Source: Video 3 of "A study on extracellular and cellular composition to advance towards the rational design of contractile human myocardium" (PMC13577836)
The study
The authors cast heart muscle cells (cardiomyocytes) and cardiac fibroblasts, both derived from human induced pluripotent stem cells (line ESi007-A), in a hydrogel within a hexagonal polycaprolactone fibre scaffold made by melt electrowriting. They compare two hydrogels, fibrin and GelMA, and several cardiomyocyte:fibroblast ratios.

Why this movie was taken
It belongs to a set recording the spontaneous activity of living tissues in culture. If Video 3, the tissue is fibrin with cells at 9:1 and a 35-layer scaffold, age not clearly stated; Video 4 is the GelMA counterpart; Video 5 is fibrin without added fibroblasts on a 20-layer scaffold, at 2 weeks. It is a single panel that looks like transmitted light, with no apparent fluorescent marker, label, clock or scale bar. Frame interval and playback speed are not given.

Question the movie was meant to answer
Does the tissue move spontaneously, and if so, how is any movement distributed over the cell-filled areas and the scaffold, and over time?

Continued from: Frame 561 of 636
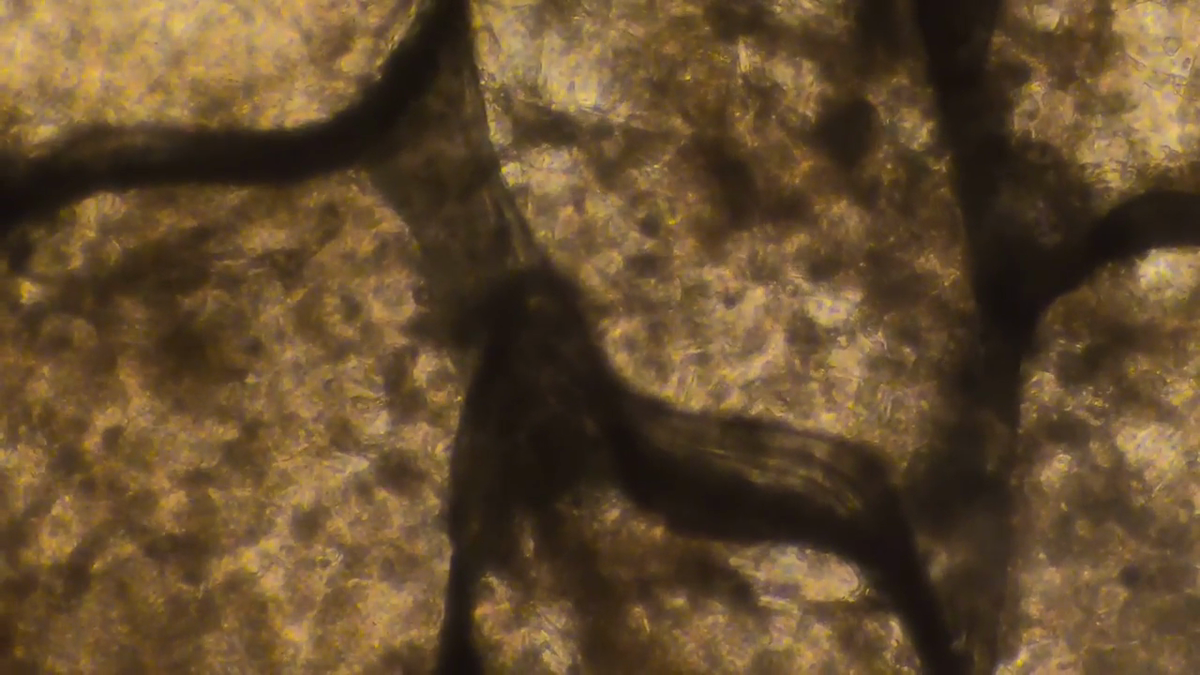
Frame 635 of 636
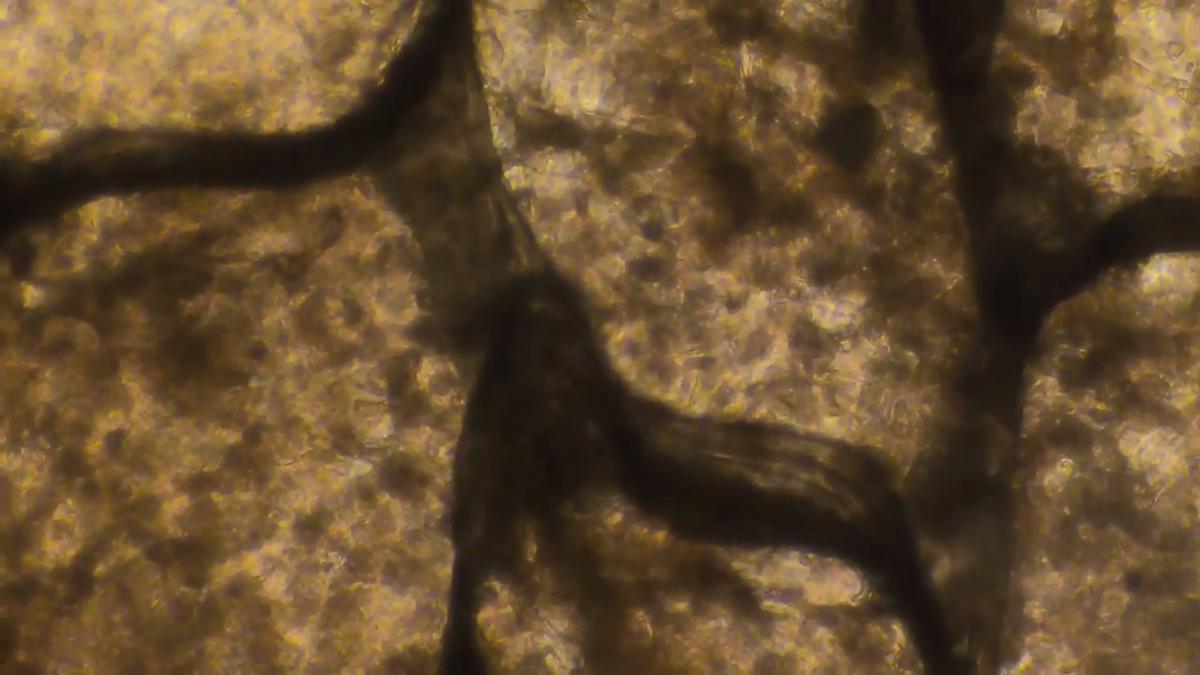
The tissue completes another beat before the movie ends, after peaks near frames 567, 585 and 609. The wall junction stays nearly still from about frame 617 to 624, moves toward the central pore with its branch, the adjoining gel and the nearby dense cluster, is most displaced around frames 629 to 631 and is near its resting place by frame 635. This fits rapid calcium release and crossbridge attachment, followed by calcium removal while the bent fibres spring back.

The oblique wall again travels about as far as the junction. The uneven part of the motion is a gradient across the whole field, largest in the gel above the outer branch and smallest in the pore on the opposite side. The responsible cells and any electrical coupling between pores remain unresolved.

The beat near frame 609 pulls sideways as usual, but its other component is reversed: the tissue lies closer to the central pore instead of moving toward the pore beyond the oblique wall. The shared motion is therefore not identical from beat to beat, perhaps because the construct shifts on its support.

Since frame 561 the resting position has crept a little further in the same two directions. The near-complete recoil argues against a growing contracture, and the gel shows no visible detachment from the fibres.

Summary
The cardiomyocytes in this engineered tissue beat rhythmically: calcium-triggered sarcomere shortening presumably pulls on the gel, and the fibres bend and spring back. Thirty beats occur in 636 frames, one about every 21.5 frames, with no long pause. Frame 5 lies at the peak of the first beat, frame 11 just after its recoil, and frames 21, 455 and 561 at the end of rest phases; frames 119, 229, 335 and 635 fall in recoil.

Each beat displaces the whole field by about 0.4 to 0.7 percent of its width, the oblique wall as much as the wall junction. Within this common motion the tissue shortens sideways by 0.10 to 0.17 percent, against about 0.01 percent or less at rest, and the central pore narrows slightly in nearly every beat. The pull is somewhat quicker than the recoil, at about three against four to five frames in most cycles.

The resting position also creeps by about 3.5 percent of the field width, with brief reversals. Nearly all of this arises around beats, while the quiet phases contribute very little, so slipping or incomplete recoil of the construct is likelier than steady stage drift. Pores largely keep their shape, which argues against contracture.

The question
The movie answers the question largely. Reversible movement recurs to the end, involves cell-filled gel and scaffold together without visible slip, and is graded across the field: the gel above the outer branch moves up to about twice as far sideways as the gel in the pore on the opposite side. Regions start within about one frame of each other. That the beating is spontaneous depends on the study's description, since the frames cannot exclude external pacing. In a related movie of the same study, an empty area beside a beating construct stays still, which supports tissue rather than stage motion in such recordings. Which cells pull, and whether pores are electrically coupled, remains unresolved. Without a frame interval no beat rate can be given, and the movie alone cannot compare hydrogels or cell ratios.

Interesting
1. Beats recur every 18 to 24 frames. One dominant pacemaker region may drive the tissue (high confidence in the regularity, low in its source). In such cells automaticity relies on calcium release as well as membrane currents (PMC5808345). Voltage or calcium imaging across pores could locate the origin; ivabradine and ryanodine could separate the two mechanisms.

2. Resting-position changes, the largest near frames 28, 51, 115, 312 and 353, are tied to beats. Contraction may make the construct slip on its support, or the gel may not fully recoil (high confidence in the timing, low in the cause). Blebbistatin should abolish beat-timed steps; beads in the gel and on the dish would separate slip from deformation.

3. Displacement per beat is roughly a third larger from about frame 155 onward, yet sideways shortening within the field does not increase. The extra motion may come from looser support or stronger pulling elsewhere rather than stronger local contraction (moderate confidence in the difference, low in its cause). Filming the whole construct at once with calcium imaging could distinguish these.

